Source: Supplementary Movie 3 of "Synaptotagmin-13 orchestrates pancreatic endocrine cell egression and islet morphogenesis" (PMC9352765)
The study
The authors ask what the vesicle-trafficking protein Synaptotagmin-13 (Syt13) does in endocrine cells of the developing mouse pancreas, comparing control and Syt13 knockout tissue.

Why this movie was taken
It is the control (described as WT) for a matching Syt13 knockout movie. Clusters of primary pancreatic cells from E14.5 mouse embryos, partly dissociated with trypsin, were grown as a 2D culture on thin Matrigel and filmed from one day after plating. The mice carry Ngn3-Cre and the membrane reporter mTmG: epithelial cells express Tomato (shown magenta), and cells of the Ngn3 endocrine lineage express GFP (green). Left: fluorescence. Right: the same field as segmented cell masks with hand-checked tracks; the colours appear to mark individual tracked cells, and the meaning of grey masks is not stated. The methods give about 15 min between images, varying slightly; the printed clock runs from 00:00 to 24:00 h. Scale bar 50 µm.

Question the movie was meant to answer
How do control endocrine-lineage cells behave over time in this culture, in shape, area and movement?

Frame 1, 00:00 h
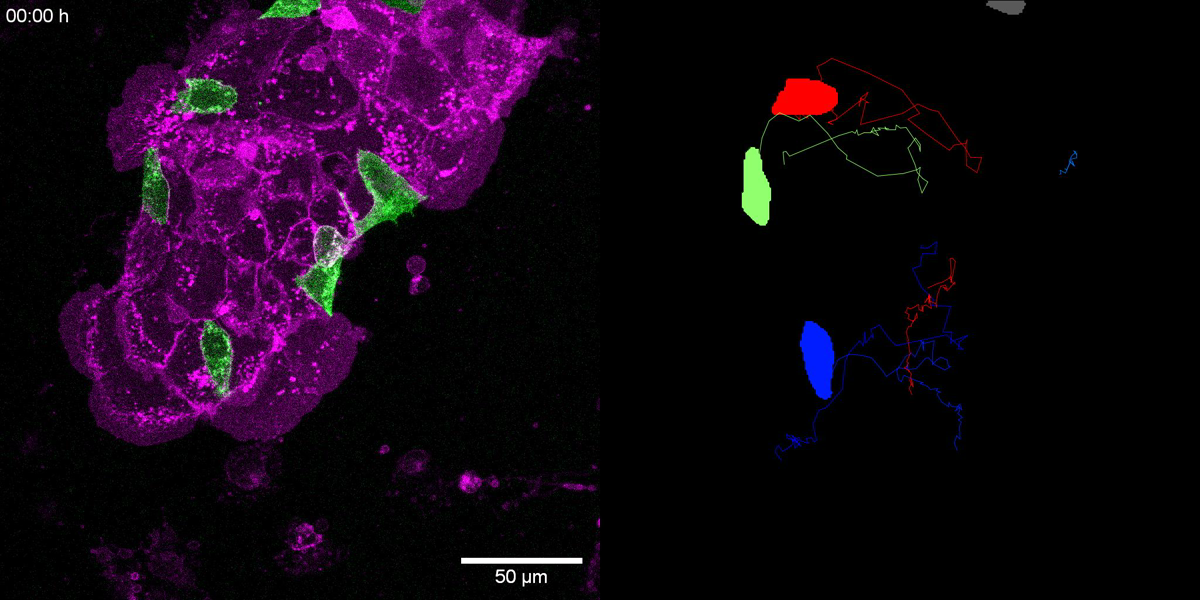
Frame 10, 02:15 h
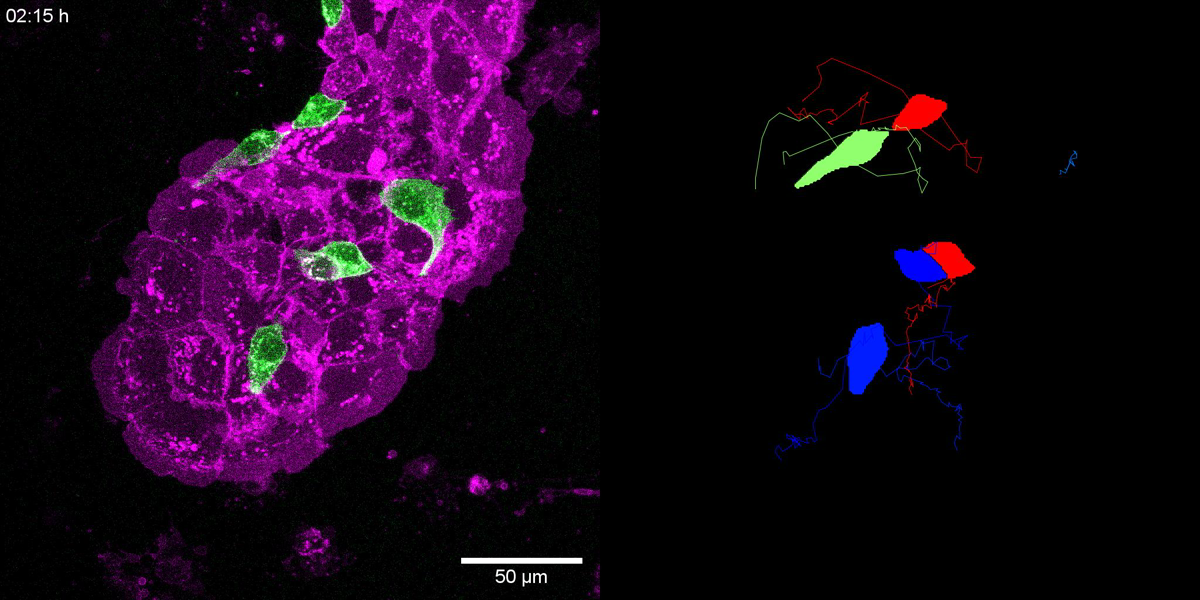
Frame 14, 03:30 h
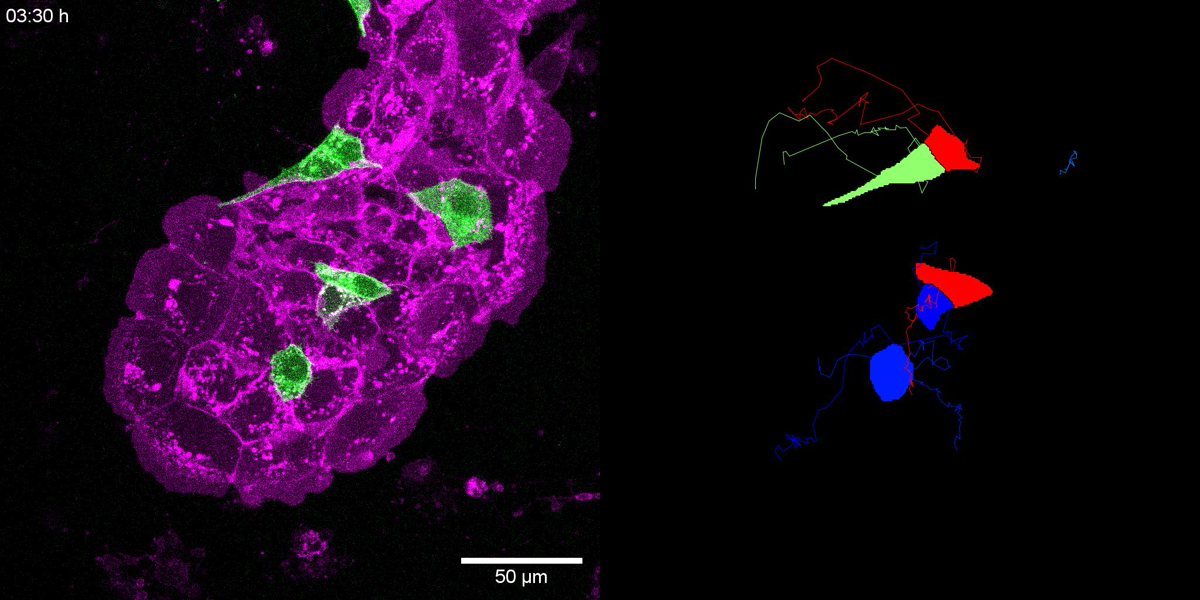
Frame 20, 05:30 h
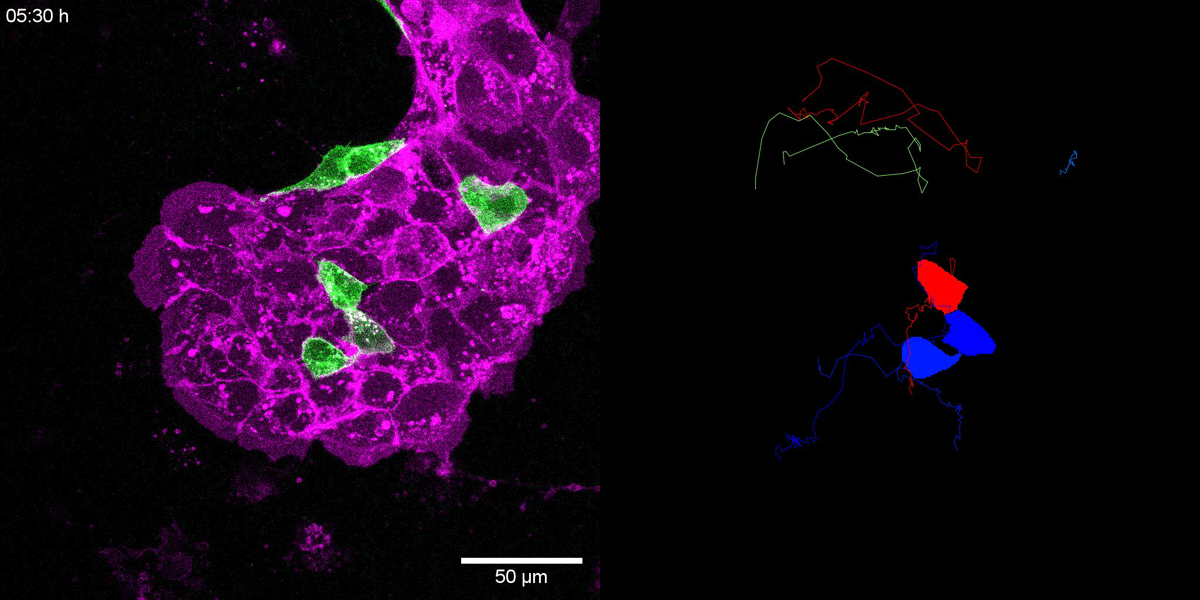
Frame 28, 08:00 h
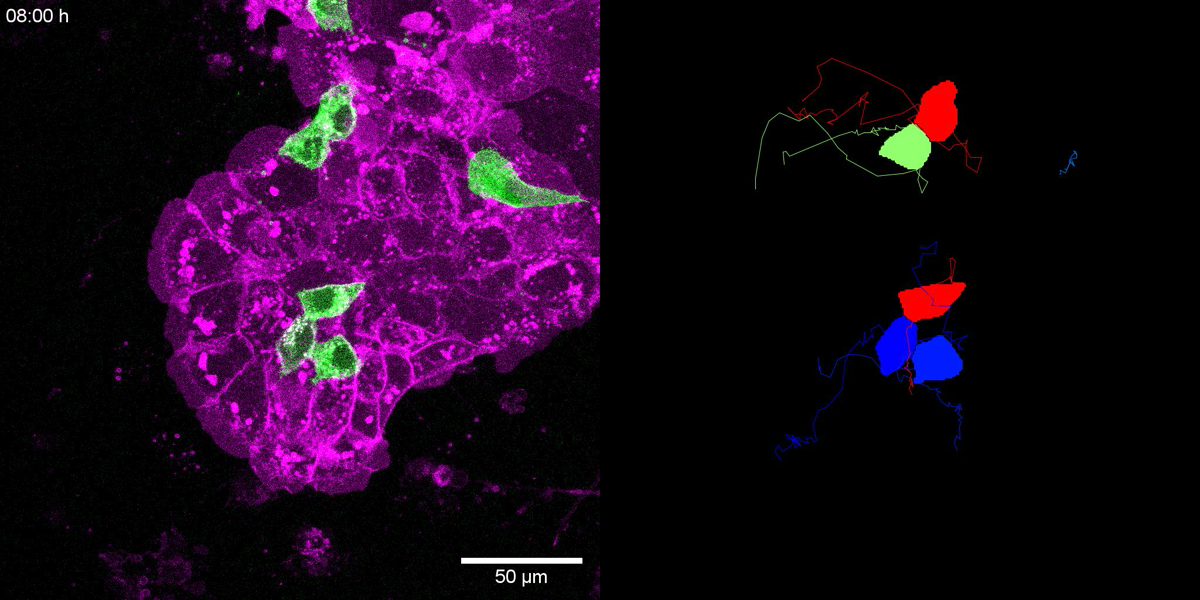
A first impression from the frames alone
Two cells carry both reporters but behave differently: one stays mixed and dim all day, the other brightens within hours. Seen: the dual-reporter cell has weak GFP and Tomato-bright puncta at 00:00 and is still visibly dimmer than its former partners, with mixed label, at 24:00. The other cell goes from barely detectable GFP (about 16:00) to an obvious GFP outline by 22:00–24:00, overtaking it by eye; my notes give about sixfold total GFP from 17:45 to 22:00. Established: after mTmG recombination GFP accumulates while old Tomato is lost only by turnover and dilution. Inference: if the dual-reporter cell had simply recombined just before filming, it should have brightened in the same way, so this weakens my earlier reading. Alternatives are recombination of one of two reporter alleles (if the mice are homozygous, which is not stated), fusion or membrane exchange with an epithelial cell, slow Tomato recycling, or a body lying partly out of the focal plane. If it is single-allele recombination, a mixed label cannot be used as a clock of endocrine age here.

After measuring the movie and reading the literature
Mixed-colour pancreas cell loses most red spots
In one culture of mouse pancreas, one cell carrying both the old red and the new green marker loses most of its red spots over a day though some red remains, while one other cell is caught switching green on, which looks like two phases of the same ordinary marker switch, though the cause was not tested.

What could not be tested comes first: allele number, nuclei, raw z-stacks and the time of Cre action. Everything rests on one dual-label cell, one late cell and four reference green cells in one control movie.

The late cell is as described. A Tomato-outlined cell beside the large green cell has background GFP near 14:30, and its total GFP rises sevenfold between 17:45 and 22:00. Its outline is visible before it turns green, so this is very probably reporter switch-on, not entry into focus.

The dual cell is indeed dimmer than its two partners throughout. Against the other two green cells it is dimmer mid-movie (110 against 150 and 172) and equal only at the end. 'Stays mixed' needs narrowing. Tomato puncta cover 9% of it at first and 3% at the end, partner level, against 6-10% in epithelium. Its core Tomato/GFP ratio falls from 0.93 to 0.50, and core GFP rises after separation. Epithelial Tomato is stable, so bleaching does not explain this.

Not all measurements agree. The final overall ratio, 0.64, is above all four reference cells (0.41-0.44). After correction for haze and bleed-through, Tomato excess falls from 46 to 12 units but returns to 22, above the reference residuals. Mean Tomato also rises as the cell shrinks, and GFP concentration is flat or slightly falling for the first half. Some Tomato therefore remains at 24 h. 'Overtaking' is true only of projected total, not mean brightness.

The best reading is one switch seen at two phases: a quick green rise in the late cell, and slow clearing of inherited Tomato in a cell that switched before filming. The reader was right that the dual cell did not behave like one recombined just before filming, but a special cause does not follow. One-allele recombination is possible, since the paper states ROSA26 mTmG/mTmG; it predicts a Tomato plateau. Puncta show none above partner level (bootstrap 0-0.03), while the ratio plateau is unconstrained. I give 65% to the ordinary switch and 18% to one allele. In the knockout movie one cell remains mixed for 16 h, with rising surrounding Tomato as a confounder.

The paper's figure of this experiment plots only speed, area and solidity; explant and 2D-culture panels elsewhere show no reporter kinetics. Green appearing before red is lost is published in mTmG human ES cells (PMC3468579), and mixed colour as one-allele recombination in fibroblasts (PMC13464824). What is left is two single-cell time courses. Low interest.

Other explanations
1. One-allele recombination (about 18%). For: the paper states ROSA26 mTmG/mTmG; residual Tomato excess and B/G above 4 of 4 reference cells; final GFP about 0.73 of partners; flat early GFP; late Tomato rebound. Against: puncta fall by about two thirds to partner level with no detectable plateau above it, whereas continued synthesis should hold them up; two other green cells end equally dim without excess Tomato. Not excluded.

2. Focus/thickness as the main cause of dimness (about 10%). For: area 916 > 2050 > 1147 px while GFP concentration rises as area shrinks; z handling of the displayed movie unstated. Against: does not by itself explain a falling two-colour ratio and puncta loss.

3. Engulfment, membrane uptake or fusion (about 5%). For: Tomato puncta and close contact at the start. Against: no fusion seen, the cell keeps its own outline and separates; nuclei unlabelled, so untested.

4. Cell-specific slow Tomato recycling (about 2%): no separate evidence.

For the late cell, focus entry is unlikely: outline visible first, and mean GFP rises 4-fold while Tomato rises about 1.5-fold.

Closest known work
Nearest: PMC3468579 (opened by keyword passages). mTmG human ES cells: GFP within 24 h of Cre transduction, GFP+/Tomato+ cells by 48 h, Tomato falling over days 3-6. Same: green first, old Tomato lost later. Differs: flow cytometry of populations, single-copy reporter, dividing hESC, slower.

PMC13464824 (opened by keyword passages): mixed red/green adult cardiac fibroblasts read as one-allele mTmG recombination. Same: the rival. Differs: inducible Cre, no kinetics.

PMC9352765 (source, opened): neither cell described.

Left as new: only the single-cell time courses of one dual and one late cell in the Ngn3 lineage. Other search hits were seen as titles/openings only, and the search reaches only part of the literature.

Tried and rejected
A check merged the two blue tracks; its dual and blue2 values were discarded and the tracks separated in a check. The GFP-threshold tracker merges touching cells and was not used for the dual cell. Totals were not used as synthesis because they follow visible area. Tomato-to-ring was judged unreliable because ring haze changes, but it rises late (0.96) and is reported as contrary. My earlier wording that B/G loss was to partner level, and that dimness was simply within the neighbours' range, was too strong: a check shows residual Tomato above 4 of 4 cells and mid-movie GFP below all 4.

